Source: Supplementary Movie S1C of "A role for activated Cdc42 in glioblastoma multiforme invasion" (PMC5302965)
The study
The authors change the amount or activity of the small Rho-GTPase Cdc42 in human glioma cell lines and test what this does to cell shape, migration, invasion, proliferation and tumours in mice.

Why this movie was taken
It is part of a 3D invasion assay comparing uninduced, constitutively active and dominant negative Cdc42. LN229 tet-on cells carry eGFP fused to dominant negative Cdc42 (T17N). Spheroids 150-200 µm across were given doxycycline for 24 h to induce expression, then embedded in Matrigel. Green is the GFP-Cdc42 fusion, so it marks expressing cells. Single panel, spinning disc confocal, 10x objective, z-stacks stated as every 5 min at 37 °C. The printed clock runs from 0 to 15 h. No scale bar.

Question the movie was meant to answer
Do cells of this spheroid move out into the surrounding Matrigel, and if so, when and how many?

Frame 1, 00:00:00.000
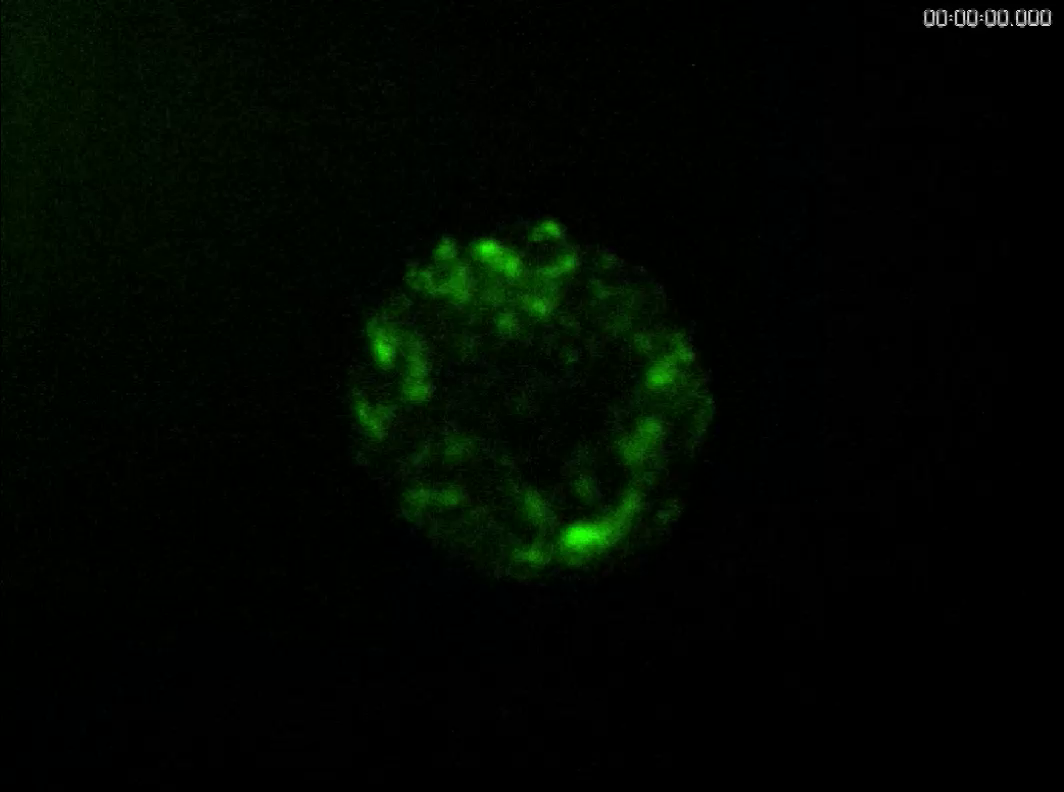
A ball of LN229 glioblastoma cells, held together by cell-cell adhesion, sits in Matrigel, a laminin- and collagen IV-rich matrix. To invade it, a border cell must polarise outward, extend protrusions, grip the matrix through integrins, pull, and loosen its hold on neighbours. Cdc42 normally helps by cycling to its GTP-bound form, which drives actin assembly through N-WASP and formins and orients the cell through Par6-aPKC. The T17N mutant, which is probably the fusion expressed here, binds exchange factors unproductively, so endogenous Cdc42 should stay largely inactive. The test is whether cells still leave when this switch is blocked. Rac and Rho pathways could still support some movement.

At time zero the spheroid is compact and round, with no expressing cell or protrusion in the surrounding matrix. Expression is uneven: strong cells and clusters lie mostly in the outer shell, some stretched along the circumference, as border cells often are in compact spheroids. The dim centre probably reflects poorer doxycycline access or light lost in deep tissue; a dead core is less likely at this size. Because only the GFP-Cdc42 fusion is seen, non-expressing cells could escape unnoticed. The expressing rim cells already touch matrix, so they are the ones to watch.

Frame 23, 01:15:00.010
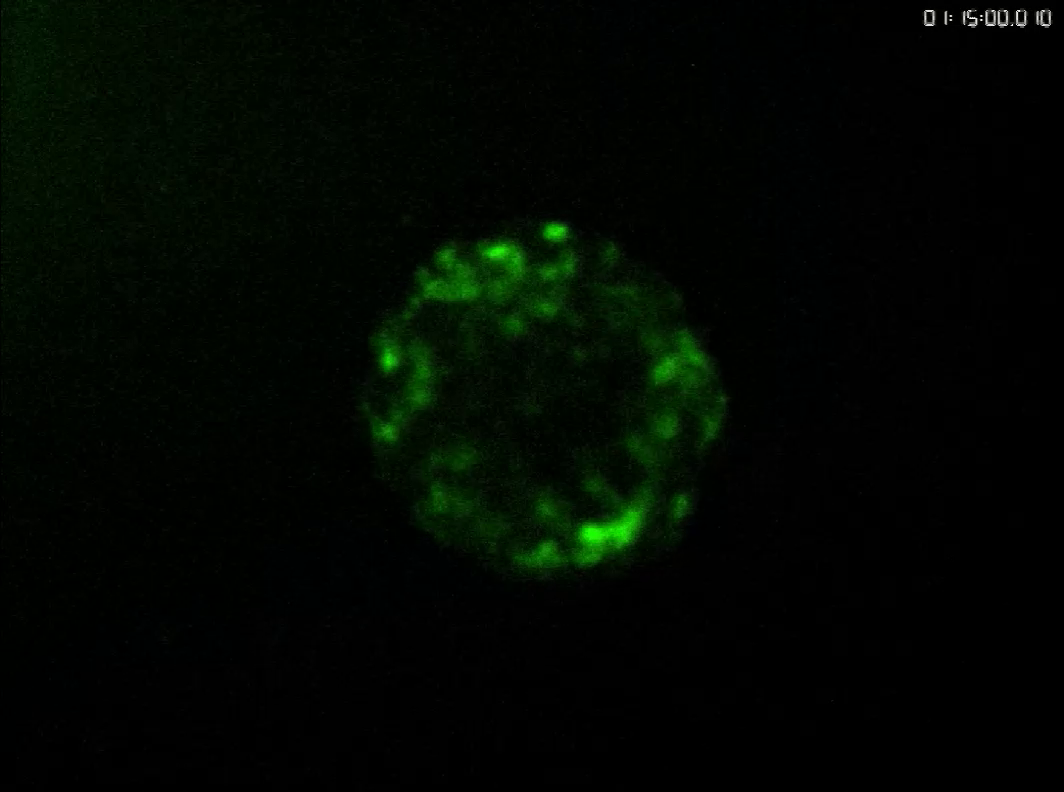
The border cells are reshaping and rearranging while remaining part of the spheroid; none has begun to invade in these first 75 minutes. The outline stays round, and no GFP-Cdc42-positive protrusion or separate cell appears in the Matrigel. Within the rim, a hooked cell at the top gathers into a compact body over roughly the first 40 minutes. The long crescent along the lower rim, perhaps several adjoining cells, keeps its tail longer, then shortens and thickens near the end. On the right flank, a broad expressing patch resolves into smaller ones.

The expressing cells are therefore not frozen. Actomyosin contraction under RhoA-ROCK probably drives the compaction, since it does not strictly need active Cdc42; rounding for mitosis or a slight focus change could look similar. Retention fits weak outward polarity under T17N, but it is too early to call this a block: even competent glioma cells often need hours to grip and enter matrix.

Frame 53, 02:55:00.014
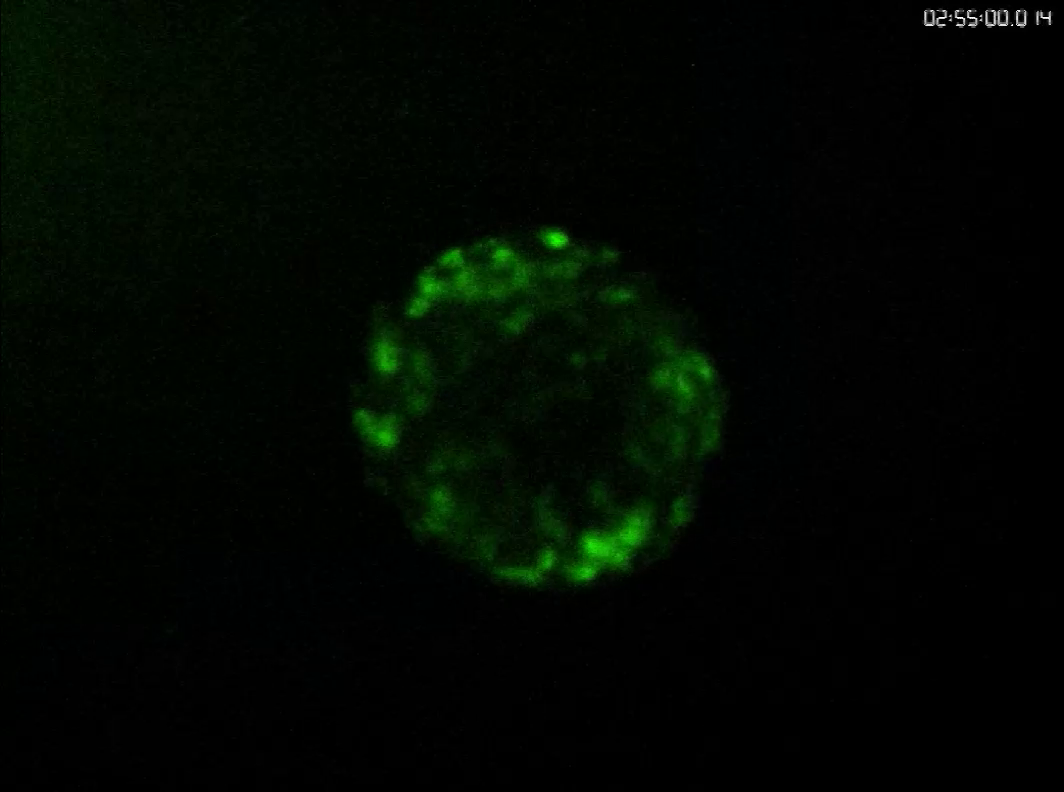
Nearly three hours in, the border cells are still remodelling within the shell, and none has left the spheroid. On the left flank, an expressing cell, or a close pair, broadens toward the matrix over the last half hour or so and now makes a shallow bulge less than a cell wide. This may be a first attempt at protrusion, but a contractile bulge or neighbours pushing from behind would look the same at this resolution.

Elsewhere, shape change runs along the surface. A cell at the lower pole flattens along the circumference, the neighbouring bright crescent becomes lobed, and the thin tail of the upper-left cluster gathers into a thicker end. Cell-cell adhesion and cortical tension probably still outweigh outward traction. Several inner expressing cells fade while the rim stays bright; a slight focus drift could explain this, so it is not evidence of outward sorting. Retention remains consistent with T17N, but the flank bulge is worth following.

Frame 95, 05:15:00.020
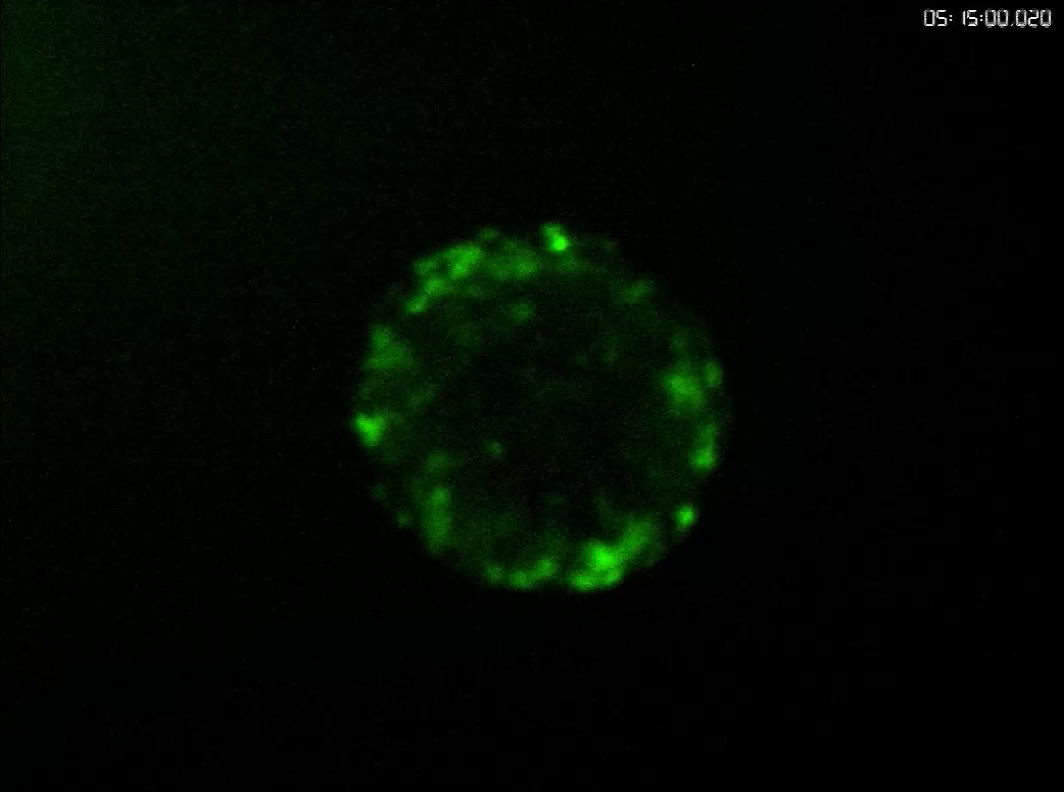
Five hours in, the border cells still turn their activity into rounding and rearrangement within the shell rather than into entry of the matrix. The left-flank bulge has not become a leading protrusion: the expressing cell stays broad until about 4 h, then shrinks to a smaller body at the same boundary. That weakens the idea of an invasion attempt, since a cell gripping Matrigel should lengthen outward.

On the lower right flank, a cell stretched along the surface gathers into a compact, bright body between about 4:05 and 4:30 and stays that way. Cortical actomyosin contraction could do this; so could mitotic rounding, but no daughter pair is visible. The cell at the top becomes two-lobed, with a small outward knob that needs following.

The spheroid widens only slowly, by about 3% over this interval and 6% since time zero, and no expressing cell lies outside it. The loss of signal just inside the rim continues, so the expressing zone is now more peripheral, through sorting or a shift of the optical plane. Retention does not yet point to T17N: in the companion movie the uninduced spheroid also keeps its cells at this age, whereas the GFP-positive spheroid that matches constitutively active Cdc42 is already ringed by separate cells.

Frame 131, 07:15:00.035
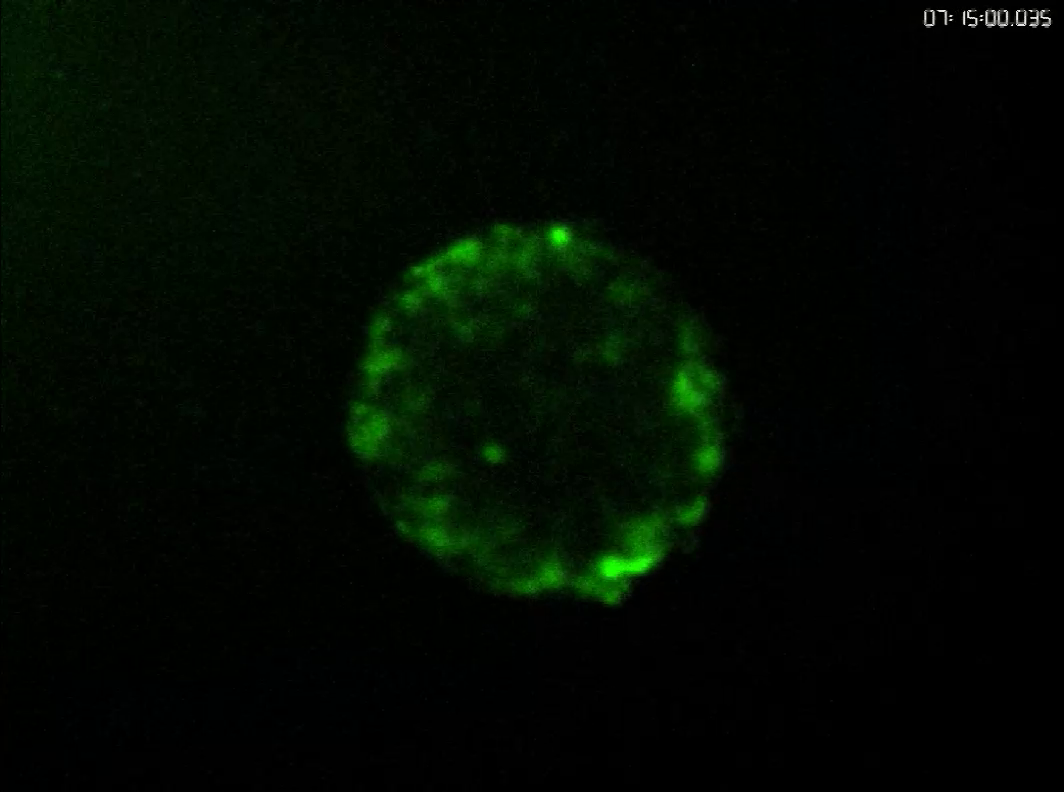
Border cells keep switching between compact and spread shapes, and one site at the lower pole now pushes a little into the matrix, but no expressing cell has left the spheroid by 7:15. The bulge shows by about 6:15 and persists for an hour as a dim, blunt lobe still joined to the shell, while the bright cell beside it draws out into a bar along the surface. A persistent lobe could be early, weakly polarised protrusion driven by Rac or residual Cdc42, or a cell squeezed outward by contracting neighbours; a thin, lengthening process would favour invasion.

Other shape changes reverse. The top cell's outward knob is drawn in by about 6:55, so it was not a lasting leading edge. The rounded cell on the lower right flank stretches along the surface again after 6:35, with no clear daughter pair, which favours reversible contraction over division. The left-flank cell broadens again. Actin remodelling thus continues while sustained outward polarity still appears rare. T17N would predict that, but so would the assay's normal lag, since the uninduced companion spheroid also shows no cells spreading into the matrix by this time.

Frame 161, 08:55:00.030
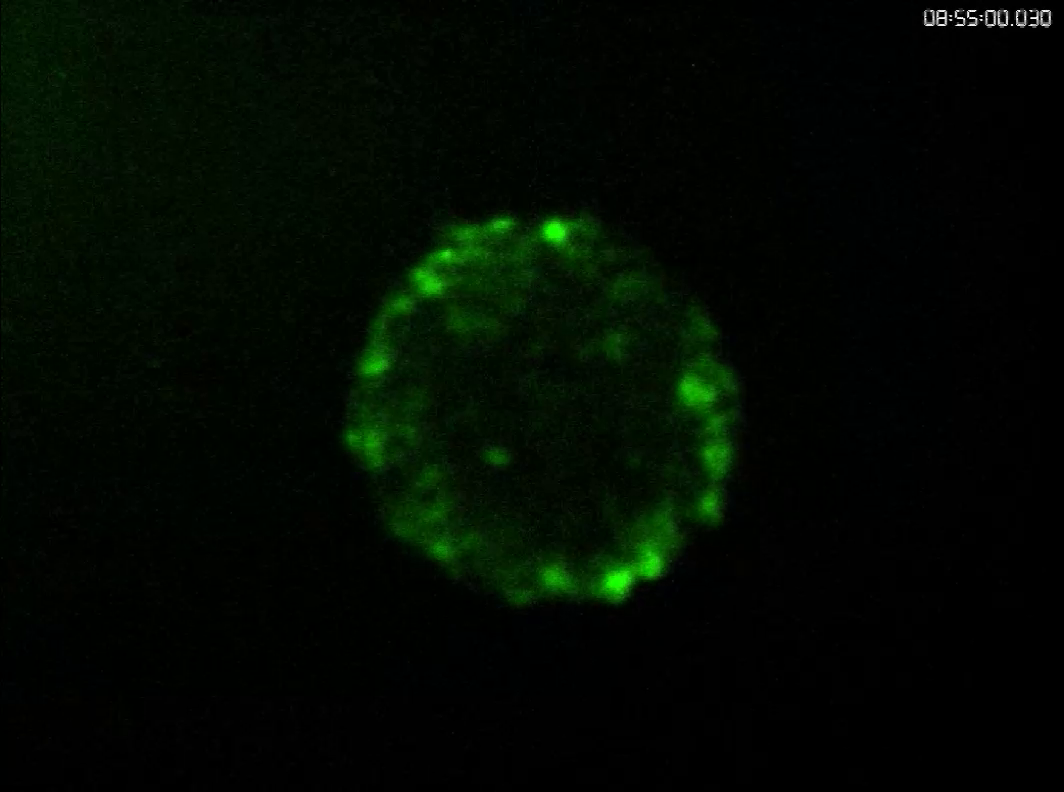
The border cells press slightly further into the matrix on several sides, yet none detaches, so by 8:55 the spheroid has loosened its outline without releasing an expressing cell. The right flank and the upper-left shoulder each move out by well under a cell diameter, and a small cell on the lower right flank now stands out as a knob. Limited spreading against Matrigel, growth of the cell mass or relaxing surface tension could all do this, and a small focus shift could contribute.

At the lower pole, the lobe has not lengthened into a process, which weakens the case for invasion there. The neighbouring bar gathers into a bright, compact body by about 8:05, then two separate bodies are clear by 8:55. Division is possible, but two adjoining cells contracting apart fits as well, since the bar was already lobed. Contractility evidently persists while sustained outward polarity does not show. The comparison is only now becoming informative: the uninduced companion spheroid begins to put its first thin, spread cells into the matrix at about 8:20 to 9:10.

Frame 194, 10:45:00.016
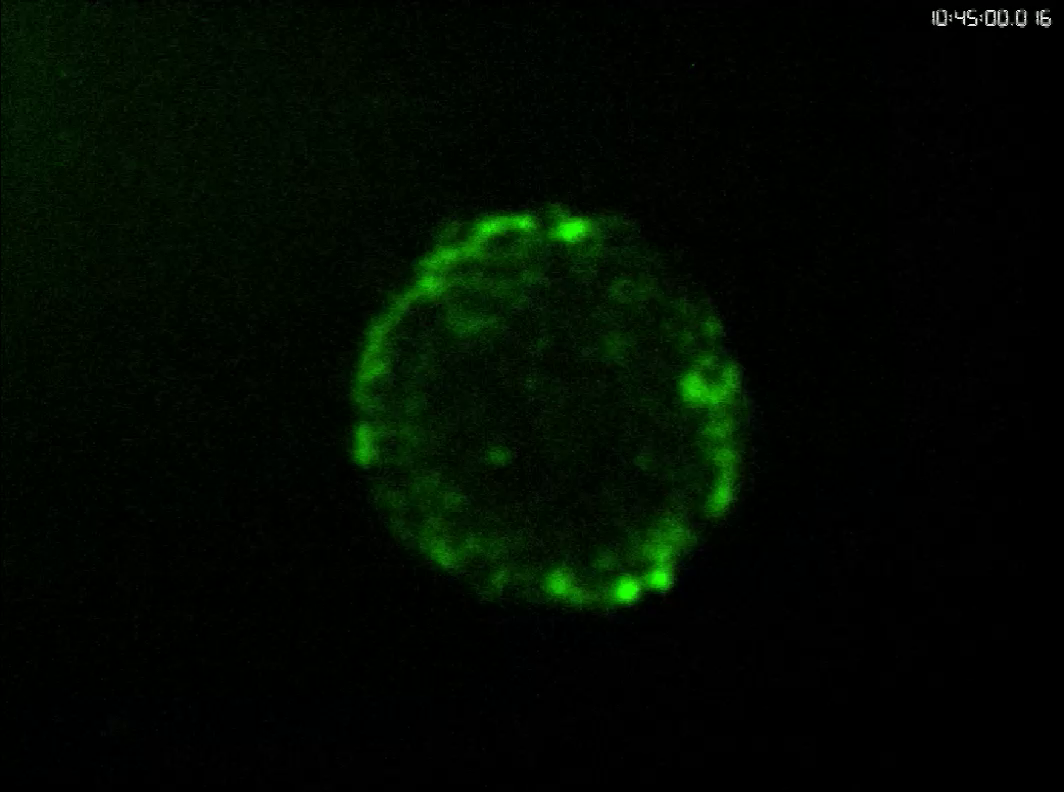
A first expressing cell probably separates from the spheroid now, while most border cells spread along the surface rather than into the matrix. From about 9:45 a very dim GFP-Cdc42-positive body lies just outside the bright top cell, roughly one cell width beyond the rim, and by 10:45 it remains separate. It appears already outside, so it may have left the shell above or below the optical plane; its dimness fits low expression or a position out of focus. Nearby, the bright top cell puts out a short, dim arm from about 10:15, and a dim lobe swells at the upper-left shoulder.

Elsewhere movement is sideways. From the top to the left flank, separate expressing bodies join into a nearly continuous thin band, largely formed by 9:50, and the small left-flank projection is drawn in. The lower-right knob also lengthens along the rim. Adhesion to neighbours and surface tension probably guide this, with Rac supplying protrusion; slightly sharper focus may exaggerate the band. On the right flank, expressing material closes into a cup, either one cell with a nucleus low in GFP-Cdc42 or cells wrapping a non-expressing neighbour. A lower-pole cell pokes outward around 10:10 but is back by 10:30.

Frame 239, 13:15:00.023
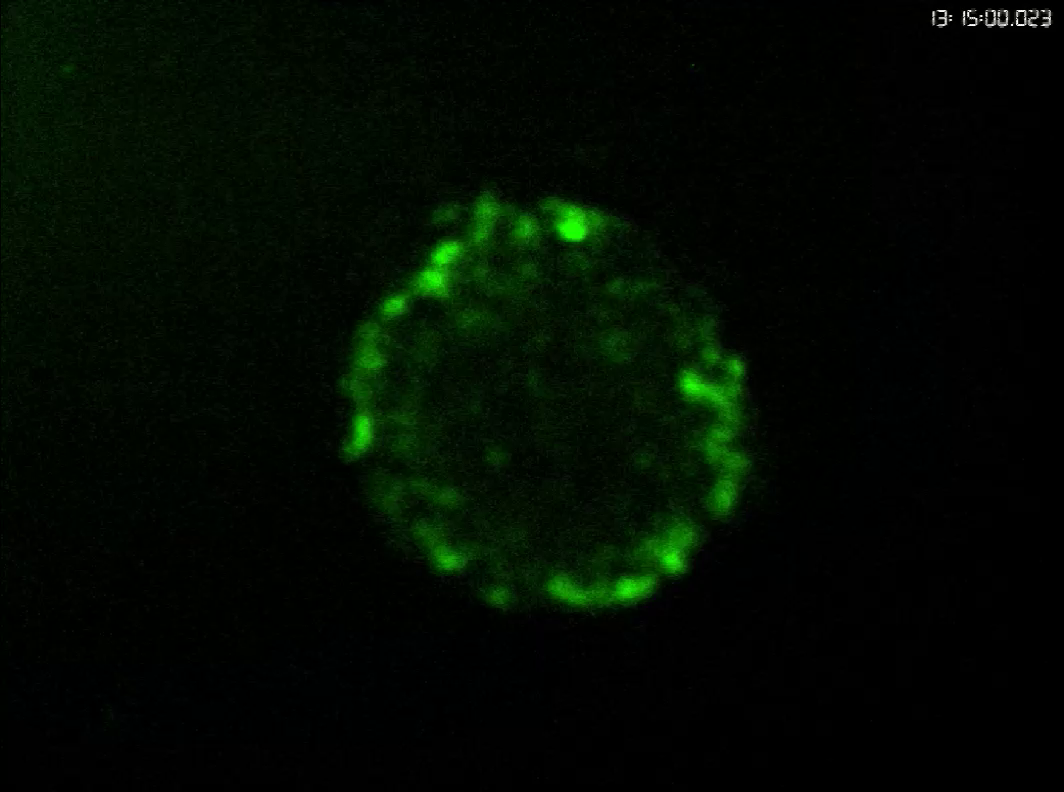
The dim cell outside the top of the spheroid keeps moving outward, and several border cells begin to point the same way, so slow invasion is under way by 13:15. The separated body moves steadily from a little over one cell width to nearly two beyond the rim, with a dark gap behind it. Slow, directed displacement of this kind suggests active migration using Rac or residual Cdc42; passive carriage by deforming matrix is possible but less likely, because the nearby rim advances less.

Closer in, a dim, rounded lobe at the upper-left shoulder comes to stand almost free, with weak signal still joining it to the shell. Beside it, an expressing cell that lay along the surface turns outward between about 12:25 and 13:15, ending as a short radial process less than a cell length long. The bright top cell's outward arm also persists.

On the upper-left side, the surface band thins and divides into distinct bodies, mostly after 12:25, probably as actomyosin contraction draws these cells in, although sliding or a small focus shift could open the gaps. Lower-pole cells flatten into a bar along the rim, and the right-flank cup opens into a branched outline. Outward movement is therefore rare and slow rather than absent, which a partial loss of Cdc42 activity could explain.

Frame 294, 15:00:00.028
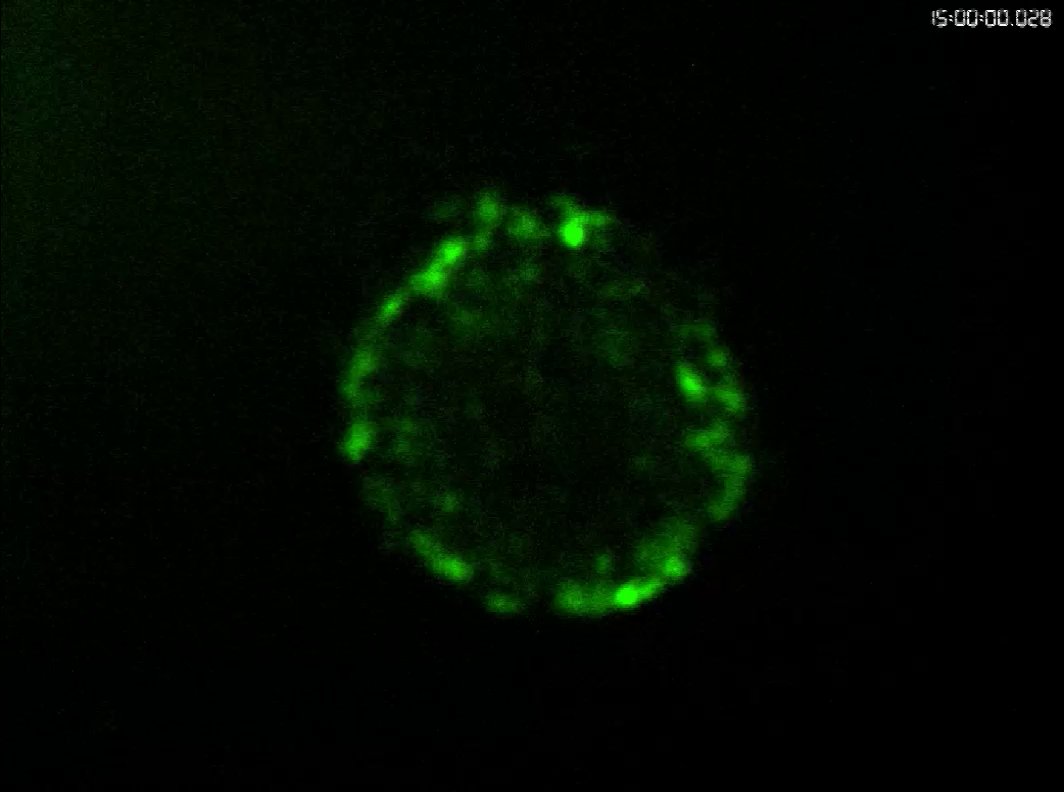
The spheroid ends the 15 hours with one dim expressing cell probably out in the matrix and nearly all the others still reshaping within the shell. The outlying body lies about two cell widths beyond the top rim, brighter than when it appeared, but its outward progress has almost stalled since about 13:15. No bright expressing cell has followed: the upper-left lobe stays almost free but in place, the radial process beside it remains short, and the bright top cell spreads two dim, short arms without its body advancing. Faint material also reaches a little beyond the right flank after about 13:45.

Within the shell, separate bodies at the upper left rejoin into a band by about 14:50, showing that this surface spreading is reversible. On the right flank, the branched chain separates into distinct bodies, some pointing inward, probably through contraction or sliding between neighbours.

The uninduced companion spheroid has many spread cells around most of its edge by 14:10, so outward movement here looks delayed and sparse rather than blocked. T17N probably causes this by occupying exchange factors, some of which may also serve Rac. The comparison is uneven, because that spheroid was seen in bright field whereas non-expressing cells are invisible here.

